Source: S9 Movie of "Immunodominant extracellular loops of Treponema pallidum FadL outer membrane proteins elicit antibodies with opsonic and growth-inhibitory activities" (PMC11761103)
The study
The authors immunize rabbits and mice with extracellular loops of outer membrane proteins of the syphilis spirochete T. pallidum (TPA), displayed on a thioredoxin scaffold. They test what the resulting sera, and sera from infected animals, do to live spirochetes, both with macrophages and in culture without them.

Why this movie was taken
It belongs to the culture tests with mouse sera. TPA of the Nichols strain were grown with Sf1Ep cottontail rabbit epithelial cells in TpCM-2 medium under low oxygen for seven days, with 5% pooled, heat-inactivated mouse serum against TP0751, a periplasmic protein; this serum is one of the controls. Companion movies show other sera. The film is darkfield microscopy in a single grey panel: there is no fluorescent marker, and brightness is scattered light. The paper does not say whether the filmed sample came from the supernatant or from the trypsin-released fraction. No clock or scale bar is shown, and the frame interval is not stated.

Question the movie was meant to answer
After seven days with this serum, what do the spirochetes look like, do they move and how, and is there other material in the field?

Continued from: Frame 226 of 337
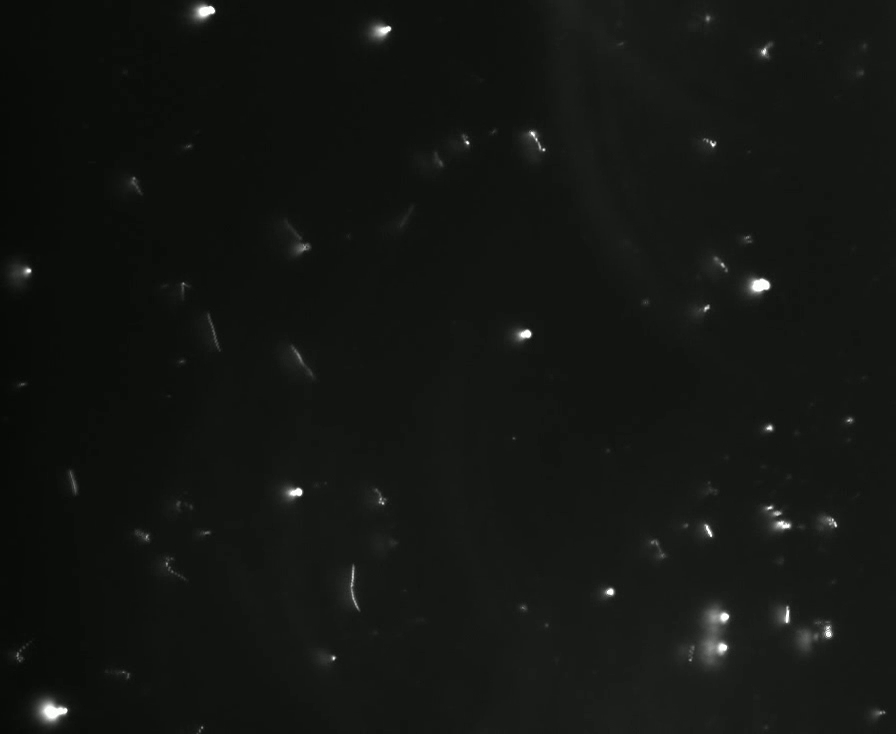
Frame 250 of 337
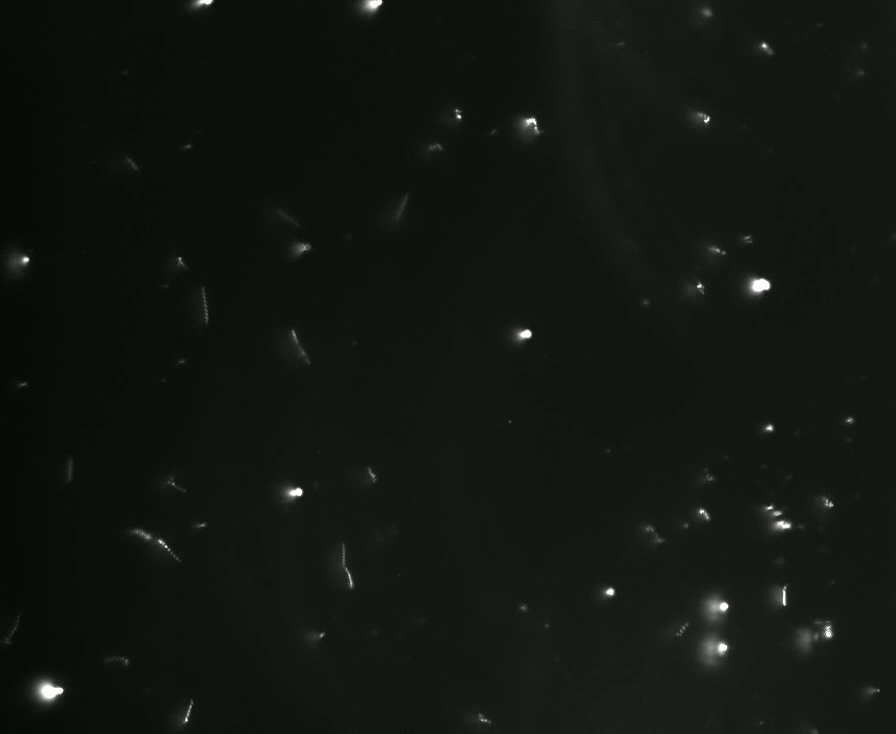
The treponemes keep changing shape in the drift. The bow of the lower cell near the bottom centre sharpens to a V, opens almost straight, and kinks again weakly on the same side. A standing kink rocking partly about the long axis would look the same, so this is compatible with, but not proof of, reshaping by periplasmic flagella. The treponeme with two bright ends, now carried toward the upper edge, had changed little but gathers into a compact hooked form; bending or turning end-on could explain this.

The lower-left drifting cell straightens and is carried against the stationary one, which stretches out, so they resemble one long filament. This is probably overlap, not growth or attachment. The upper stationary cell still alternates between steep and compact forms.

On the right, one short rod ends curled, a first hint of bending, whereas the upright one only sways. Regular helical turns remain visible, including in cells drifting in from below, and travel is still flow.

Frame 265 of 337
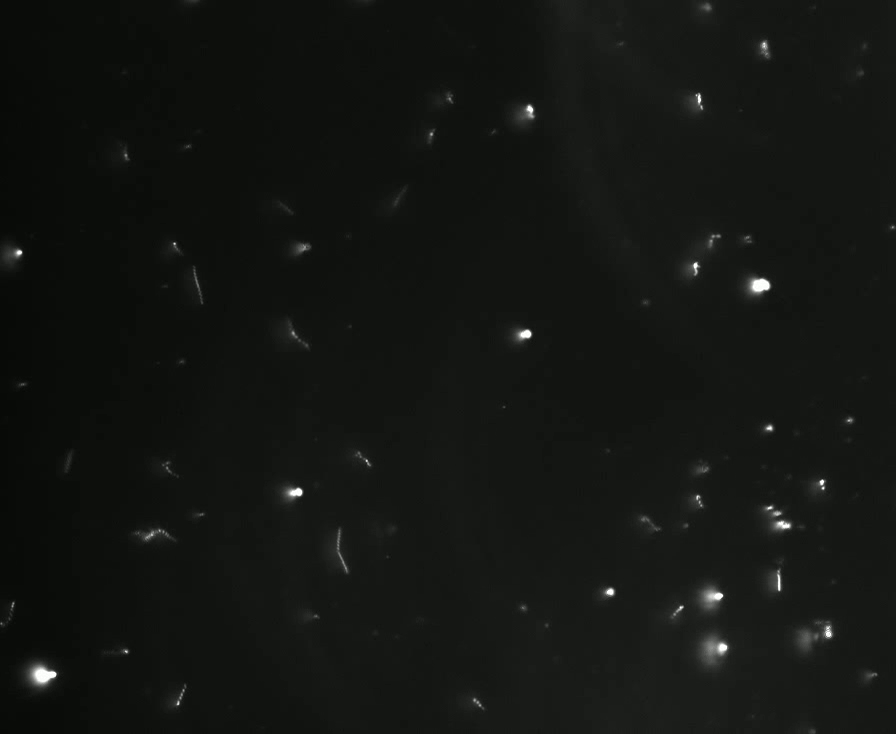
The overlapping pair at the lower left now behaves as two independent treponemes, which supports chance overlap rather than growth. The left, stationary cell stays put while the drifting one is carried up across it. Meanwhile the drifting cell goes from an oblique, nearly straight rod to a pronounced arch with its beaded turns visible. Flagellar bending probably shapes this arch, though rolling or light contact with its neighbour could contribute.

The lower cell near the bottom centre stays nearly straight for several frames, then kinks again on its original side; flexing and partial rolling of a standing kink both fit. The long cell left of centre arches one way, then curves the opposite way; a roll could produce that reversal.

The upper stationary cell swings from compact through oblique to steep without net travel. On the right, the short curled cell reopens into an oblique rod, so its curl was reversible or a matter of tilt, while the upright rod stays straight. Loose particles share the cells' drift, so there is still no clear swimming.

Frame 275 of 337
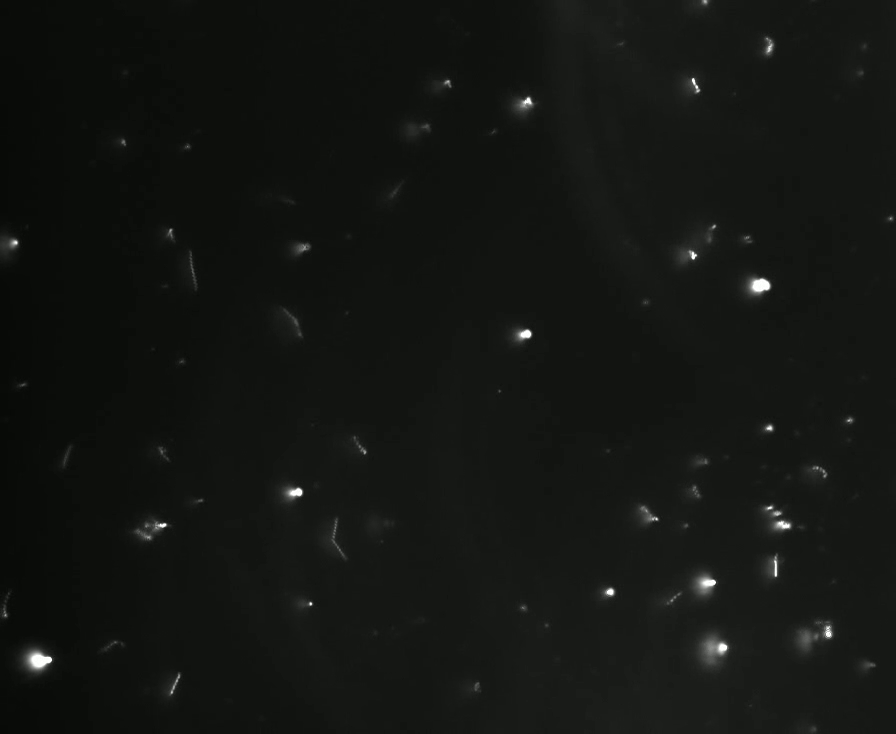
The two treponemes that overlapped at the lower left come apart in this interval. The drifting member draws clear of the stationary one, leaving a narrow dark gap between them, and gathers into a tighter, brighter form; tilt, bending or brief contact could all explain that tightening, but the separation argues against lasting attachment.

The lower cell near the bottom centre holds a V with the apex on one side throughout, sharpening somewhat. Its kink is therefore a standing one over this interval, and the cell is hardly rolling. The long cell left of centre reverses its curve early and then keeps the new arch, which a single partial roll could also produce.

The stationary upper cell swings from steep to oblique and ends as a C, bending without net travel. On the right, a compact bright body opens into an arched, beaded spirochete, another case of apparent debris that is a cell. The long, nearly straight cell keeps regular turns, and travel is still flow.

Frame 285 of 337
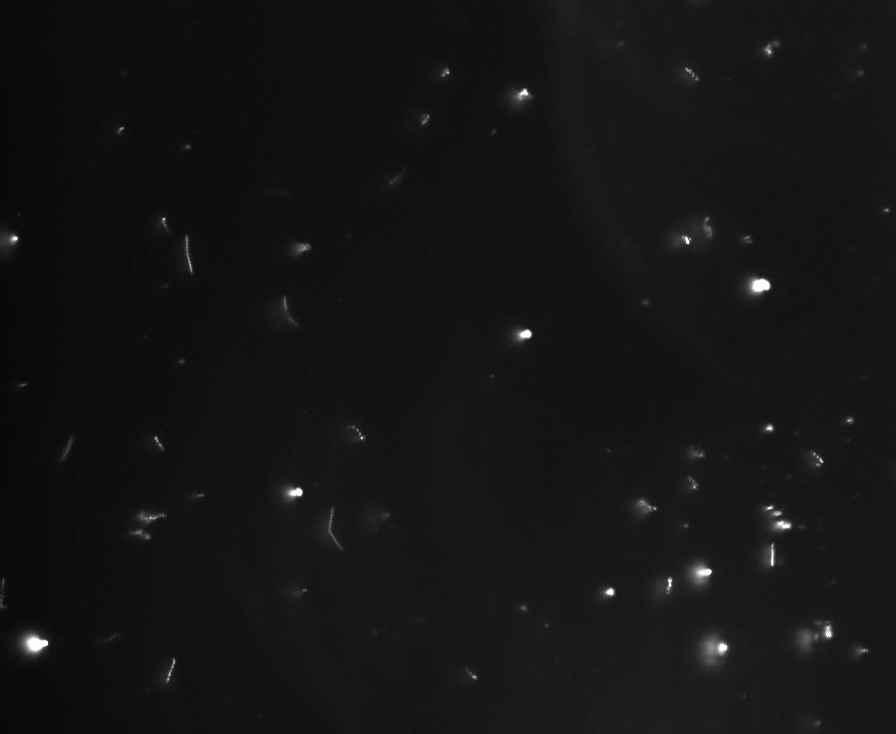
The two treponemes that overlapped at the lower left move farther apart, which confirms that they were not lastingly attached. The drifting cell opens from its tight, bright form into a beaded, nearly flat filament and is carried upward, widening the dark gap above the stationary cell. Its compaction was therefore reversible, whether from bending, tilt or brief contact.

The lower cell near the bottom centre softens slightly, then sharpens again with its apex on the same side, so it keeps a standing kink with little rolling. Its upper neighbour goes from hook to nearly straight and curves again, while the long cell left of centre passes through a straight and then a kinked form before reversing its arch; rolling could contribute there.

The upper stationary cell goes from a C through compact to oblique, then to a broader form, without net travel. On the right, the arched cell gathers into a compact form and reopens as a short beaded curve, and another swings upright. Turns persist, and shared drift still explains the travel.

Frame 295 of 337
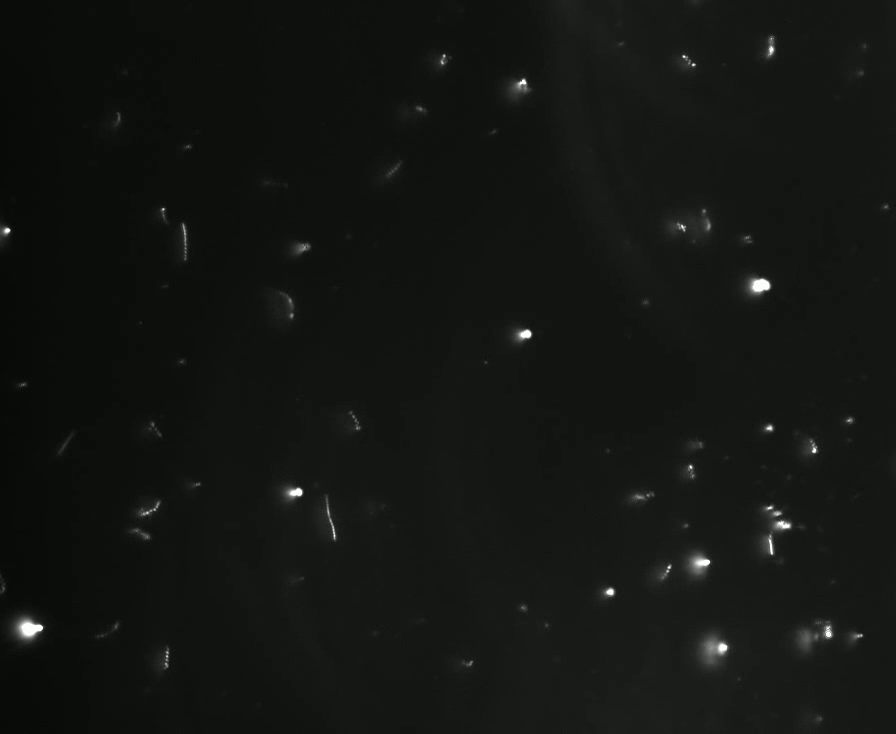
The treponemes keep changing shape in the drift, and the lower cell near the bottom centre now releases the V it had held: over the interval it opens steadily until almost straight, with its apex on the same side throughout. Its periplasmic flagella may be relaxing or redistributing the bend, but its ends stay about equally far apart, so a slow partial roll of a fixed kink would look similar. Its upper neighbour straightens and curves again with beaded turns visible. The long cell left of centre passes through a compact form into an arch facing the opposite way; turning could explain that.

At the lower left, the drifting cell moves farther from the stationary one and bows from a flat, beaded form, so it has left the overlap flexible and helical. The stationary partner stays in place as a short oblique filament, arching slightly. The upper stationary cell swings from broad through oblique to steep without net travel. A large round particle still shares the cells' drift, so there is no evidence of swimming.

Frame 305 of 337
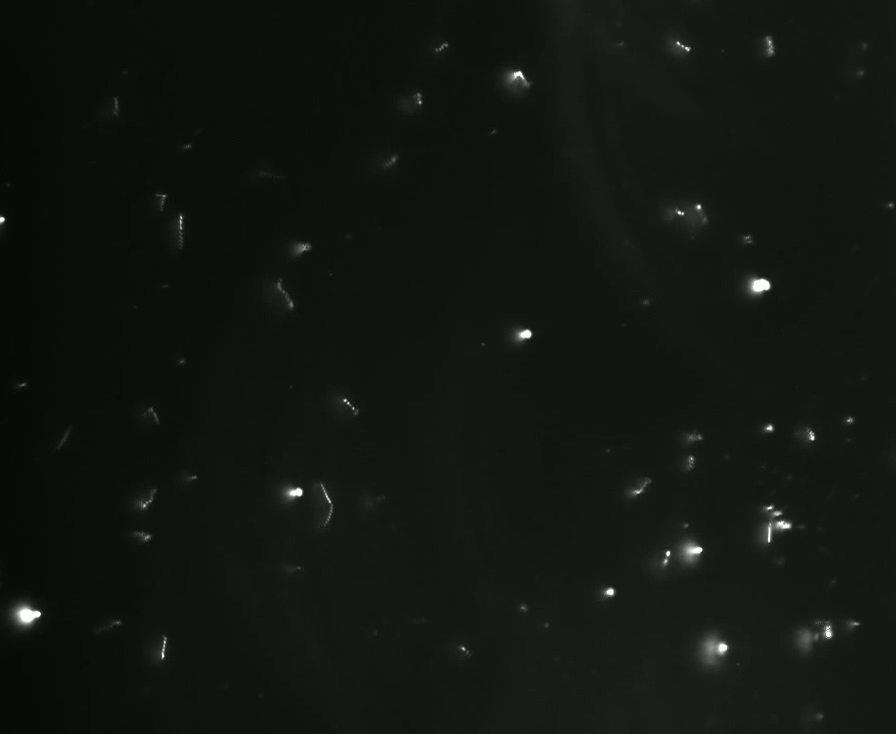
The lower cell near the bottom centre passes through straight and bends to the opposite side from the V it had just released. From almost straight, it bows and then kinks into a new V beside the fixed particle, deepening without turning back. One arm stays sharp and straight while the other curves and dims, so that half probably lies out of the focal plane. The slow unbending, straight view and opposite kink are what a rolling kinked cell shows; local bending by periplasmic flagella could add to it.

The long cell left of centre opens from an arch, through a kinked form, to an oblique, nearly straight one. At the lower left, the drifting treponeme tightens and steepens as it moves farther from its stationary partner, which becomes compact. The upper stationary cell stays steep, so activity remains uneven.

Near the upper edge, the treponeme with two bright ends, which had long been a compact bright body, opens into a chevron. Its compaction was therefore reversible, by bending or end-on tilt. Beaded turns persist in the long, straight cell, and large round particles still share the drift, so no swimming is evident.

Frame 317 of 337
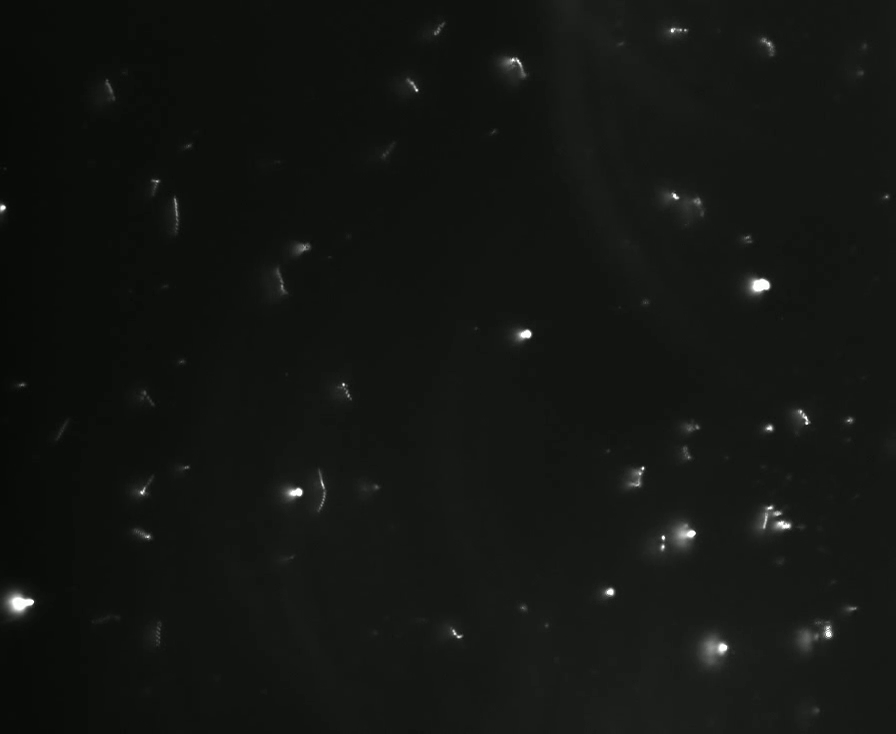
The treponemes remain flexible in the drift, and the lower cell near the bottom centre bends and unbends without changing sides in this interval. Its V beside the fixed particle opens until it is only weakly bent, then bows again with the apex facing the same way. Periplasmic flagella could release and restore such a bend, but a kinked cell rocking partly about its axis would look similar.

The long cell left of centre curls, straightens, takes a wavy form and ends nearly straight with one end bent, a sequence harder to explain by rolling alone. Below the lower-left pair, a drifting cell dims and its beads resolve into a regular zigzag, showing directly that the helix is preserved; tilt or focus probably accounts for the dimming.

Both stationary cells change in place: the upper one goes from steep to arched, the lower-left one from compact to a short oblique rod. The treponeme with two bright ends, near the upper edge, widens from a chevron into an arch as it goes on reopening. Drifting cells and a large round particle still travel together, without evident swimming.

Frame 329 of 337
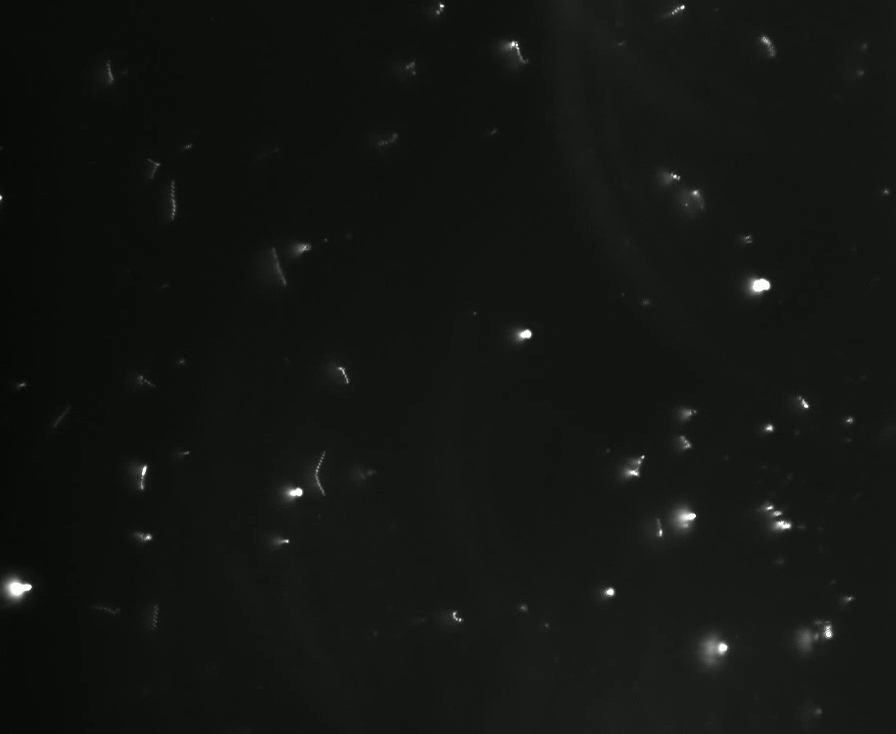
The lower cell near the bottom centre reverses its bend abruptly, leaving the side it had recently taken up. It sharpens slightly beside the fixed particle, flips to the opposite side within a couple of frames, opens almost straight, then bends again on that new side. A rolling kinked cell explains the flip, and rocking back and forth explains the straight view and return, so reshaping by periplasmic flagella is possible but not shown.

The long cell left of centre again passes through a curled form before straightening, and the drifting treponeme at the lower left folds from an oblique rod into a bent form, then reopens as a short upright one; these are better signs of flexing. The stationary partner shortens to a compact form, while the upper stationary cell loses part of its arch and becomes straighter.

Below the fixed particle, a faint filament becomes a bright compact spot, probably by tilting toward end-on. Regular zigzag turns persist in several cells. A large round particle rises with the drifting cells, so travel is still flow.

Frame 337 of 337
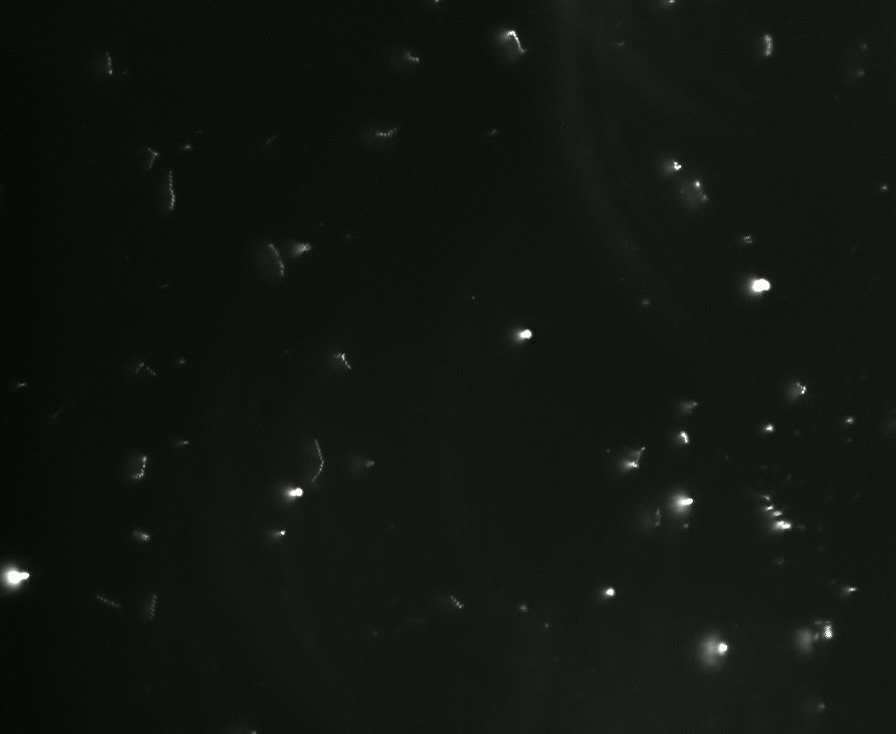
The treponemes are still bending as the movie ends, and the lower cell near the bottom centre reverses once more. Its V opens to nearly straight, then re-forms on the opposite side, while its ends stay about equally far apart. Rolling of a fixed kink explains this at least as well as flexing. Better evidence is the lower-left drifting treponeme, whose upright rod curls into a hook, and the long cell left of centre, which arches, partly straightens and arches again; periplasmic flagella probably contribute. The upper stationary cell bends at one end without travelling, while the lower-left one stays compact.

Round particles rise with the cells, so travel is flow to the end. After seven days in this control serum, many treponemes keep regular helical turns and flexibility, suggesting largely intact, probably energised cells, among bright debris and foreshortened spirochetes. Swimming, growth and any serum effect cannot be judged from this movie alone.

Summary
*Treponema pallidum* moves by rotating flagella enclosed beneath its outer membrane, so flexing or rolling suggests, without proving, an energised cell with a working envelope. At frame 1, slender, mostly single treponemes lie among brighter round particles. Throughout, cells and loose particles drift in the same direction past fixed particles, so travel is flow. Two stationary cells change shape or attitude in place: the upper one from frame 1, with a long steep, straight pause (about 73–145), and the lower-left one intermittently. From about frame 83, drifting cells repeatedly hook, straighten and bend. The lower cell near the bottom centre swaps the side of its kink often up to about frame 171, then more rarely (213, 296, 321, 333), holding a V between. Its ends draw only a few per cent closer when kinked, about half or less of what a simple hinge would give, so rolling of a standing kink explains much of this. A drifting cell overlaps the lower-left stationary one around frames 250–270 and is clear of it by 272–275, without lasting attachment. The central treponeme with two bright ends keeps its shape for long, turns compact (about 245–300) and reopens. Beaded or zigzag turns persist to frame 337.

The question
The movie answers partly. Appearance is fairly clear: after seven days with anti-TP0751 serum, many treponemes are slender, mostly single and regularly helical (frames 1, 114, 285, 337), with no obvious large clumps. They change shape, probably by flagellar flexing in some cells (hooks at frames 181–204, 317–337), with rolling and Brownian tumbling added; no independent swimming is evident. Other material is present: fixed and drifting bright round particles, probably vesicles or debris, but no recognisable whole epithelial cell. Some apparent debris proves to be foreshortened spirochetes (frames 159, 275). The companion normal mouse serum movie also shows slender, beaded treponemes, but single fields cannot be compared as counts. Viability, growth and serum effect need counts across all sera. The unknown sample fraction also limits interpretation.

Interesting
1. The lower cell near the bottom centre keeps a kink near mid-body (frames 129, 181, 285, 337), and the former V-shaped cell keeps its corner after tilting. Such kinks might mark a flexible zone where flagella from the two poles meet, or a division site. That a kink persists is fairly certain, its cause speculative. Faster three-dimensional imaging, then cryo-electron tomography of kinked cells, would test it.

2. Treponemes change shape without evident swimming. The thin medium may give little traction: *T. pallidum* is slow (about 2 µm/s), and the related *T. denticola* cannot swim in medium without polymers but translates in methylcellulose (PMC7225975). The absence of clear swimming is moderately certain, the cause speculative. Stop the flow, add methylcellulose, and compare with killed cells to subtract thermal motion.

3. Two cells stay in place while changing form or attitude (frames 1–337). They may be held by surface adhesins, or nonspecifically by the glass. Their holding position is quite certain, attachment probable, mechanism unknown. Compare fibronectin-coated and passivated glass under controlled flow, with and without adhesin-blocking antibodies.

